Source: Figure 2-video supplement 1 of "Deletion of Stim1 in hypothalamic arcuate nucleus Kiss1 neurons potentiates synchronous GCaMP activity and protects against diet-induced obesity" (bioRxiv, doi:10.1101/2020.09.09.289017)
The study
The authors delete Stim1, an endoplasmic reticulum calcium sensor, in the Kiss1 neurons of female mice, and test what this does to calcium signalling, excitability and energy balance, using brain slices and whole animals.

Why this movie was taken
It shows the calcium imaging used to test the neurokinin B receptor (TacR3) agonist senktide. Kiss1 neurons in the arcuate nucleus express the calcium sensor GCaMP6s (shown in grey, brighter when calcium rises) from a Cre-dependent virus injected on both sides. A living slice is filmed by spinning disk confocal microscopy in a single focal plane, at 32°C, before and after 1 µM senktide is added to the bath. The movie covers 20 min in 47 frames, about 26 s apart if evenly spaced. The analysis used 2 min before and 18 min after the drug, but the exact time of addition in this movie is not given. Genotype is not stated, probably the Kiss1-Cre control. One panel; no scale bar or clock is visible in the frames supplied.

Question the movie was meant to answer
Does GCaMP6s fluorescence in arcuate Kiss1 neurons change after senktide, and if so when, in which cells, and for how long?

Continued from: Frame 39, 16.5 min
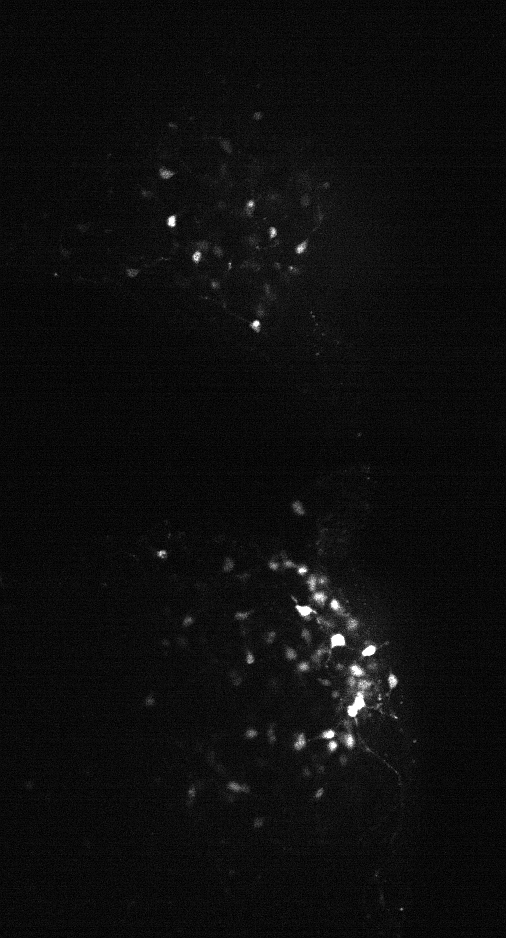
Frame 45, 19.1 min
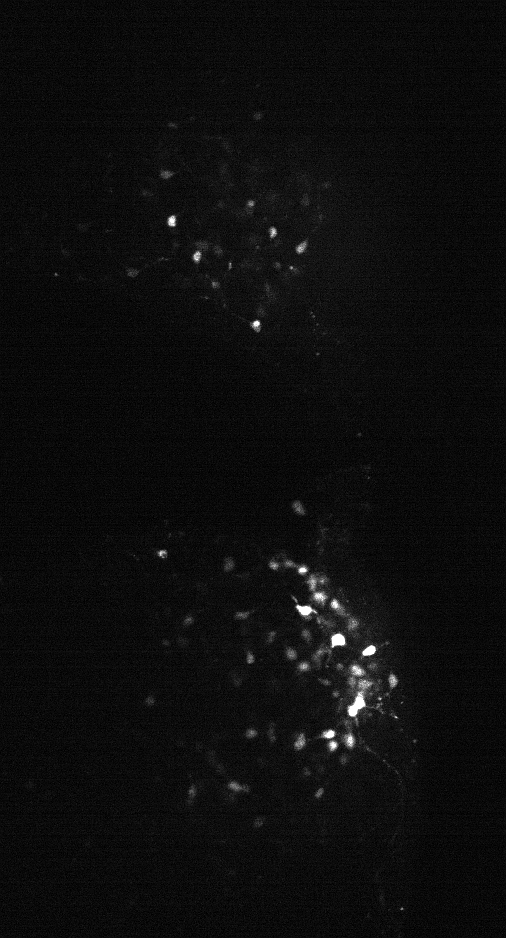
Kiss1 neurons keep drifting down, with no new recruitment and no abrupt shutoff. The soma at the cluster's outer edge loses more than a third of its remaining rise, the lowest cell of the faint column dims further, and the fine process above the latter fades almost from view. The long fibre also breaks into faint beads, so neurite calcium is nearer rest than calcium in the persistent somata. The round core soma's processes brighten a little around 17 to 18 min and then fade again, a weak fluctuation within the decline. In the other nucleus, a dorsal soma and a few inner cells dim while a close neighbour changes least.

Almost 15 min after onset, only a few core somata remain saturated and about a third of cells and neurites in the better-labelled nucleus keep more than a quarter of their peak rise. With GCaMP6s clearing in seconds, those cells need continuing calcium input, probably firing with TacR3-driven entry, perhaps store-operated entry through Stim1; this movie cannot separate them. The gradual loss fits partial TacR3 desensitization or slowing spikes. The elongated dorsolateral profile persists, as it should if the focal plane has simply settled back.

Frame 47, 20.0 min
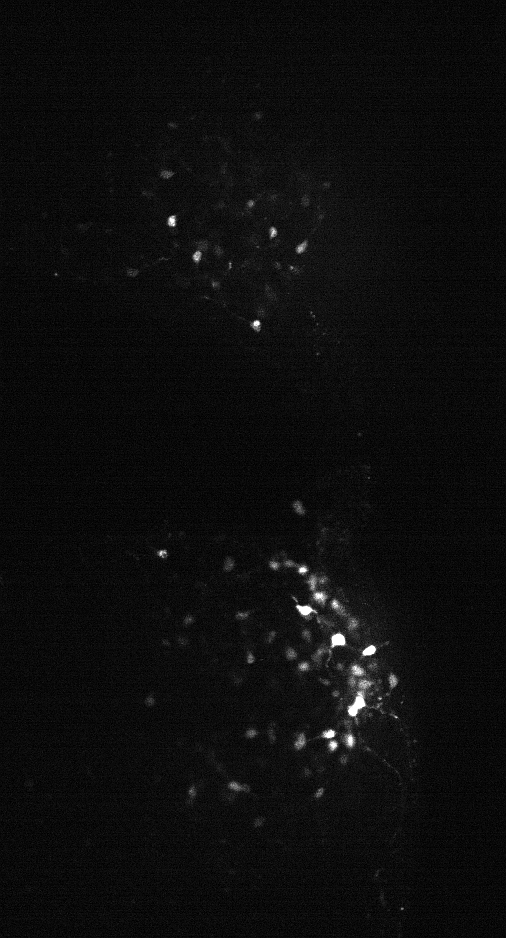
Little changes in the Kiss1 neurons up to 19.6 min, and the last frame shows only a slight, local gain in neurites of the cluster. At 20.0 min a beaded fibre leaving the lower core somata can be followed farther along the tissue edge, and the processes of the round core soma stand out a little more. The edge cell's neurite and the long fibre do not strengthen, most somata hold or keep falling, and the other nucleus shows no matching rise.

A brief return of firing in one or two core cells could do this, since thin neurites respond and clear quickly while saturated somata would hide the event. A small focus shift is at least as likely: the dorsolateral cells that never responded to the drug also brighten slightly in this frame, and the gain rests on one frame.

The movie therefore ends with recovery well advanced but incomplete. About 15 min after the first rise, the typical cell or neurite on either side keeps less than a quarter of its peak rise. A few core somata stay at the ceiling, and some others remain well above rest. That minority is consistent with persistent TacR3 drive and calcium entry, though Stim1's share cannot be judged without the knockout comparison.

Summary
In arcuate Kiss1 neurons, neurokinin B acts on TacR3, which is known to depolarize the cells and release stored calcium through Gq and IP3. Senktide drives this receptor directly. Both nuclei stayed near baseline until about 3.9–4.3 min, when a distal fibre brightened. Calcium then rose in a dense cluster at the presumed ventral margin of the better-labelled nucleus by 4.8 min, and in somata and neurites generally by 5.2–5.7 min. The other nucleus joined from 5.2 min and ran about half a minute behind. In both, activation moved from ventral to dorsal cells. Total signal peaked at about 7.0 min on the first side and 7.4–7.8 min on the other.

Calcium then waned unevenly, neurites first. The summed rise had halved by about 13 min. By 20.0 min the typical cell or neurite kept about a fifth of its peak rise or less, while a few core somata stayed saturated. Continued firing and calcium entry probably sustained them; Stim1's share cannot be judged here.

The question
The movie answers this partly. GCaMP6s fluorescence clearly rises: compare the quiet 0.0 min frame with 5.7 and 7.4 min. Responders include most visible cells of the better-labelled nucleus and many, mostly weaker, opposite. Two elongated dorsolateral cells never respond, and one steadily bright cell near the ventricle responds mainly in its process. Onset is 4.3–4.8 min in the cluster and up to several minutes later elsewhere; one soma rises only from about 11 min. Some cells are back near rest within 3 min, many by 14–20 min, and a few core cells stay high for at least 15 min.

Latency after senktide is uncertain because the addition time is not marked, and there is no vehicle control. Saturation hides the brightest cells' amplitudes, 26 s sampling hides individual bursts, and the longest responses are cut off. Bleaching is minor, since the nonresponding cells hold steady; slight focus drift affects thin processes.

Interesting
1. Recruitment sweeps from the tissue edge inward. Half-rise times in the better-labelled nucleus run from 5.4 min in the most ventral cells to about 6.6 min in the most dorsal, and the other nucleus shows the same order, 5.8 to 6.9 min. Senktide may enter from that side, or released neurokinin B and glutamate may relay the activity. The order is clear, the cause is not. Test with a co-perfused dye, faster imaging, and senktide with spiking or synaptic release blocked.

2. Neurites and the plexus at the ventricle floor begin to fade from about 6 min, while many somata are still rising or bright. Neurites may clear calcium faster, or somata may keep it high through store release and entry. I am moderately sure; focus drift and somatic saturation complicate it. Test with volumetric imaging at lower gain, plus patch recording and store-operated channel blockers.

3. Response durations differ: some dorsal cells are transient, a few core cells persist, and the elongated dorsolateral cells do not respond. This could reflect TacR3 level, calcium handling or cell health. In other slices repeated senktide gave a smaller second response, consistent with TacR3 desensitization (PMC4995096). The differences are clear, distinct subtypes only possible. Test with a repeat dose, a final high-potassium challenge, and post hoc Tacr3 and Stim1 in situ hybridization in the imaged cells.

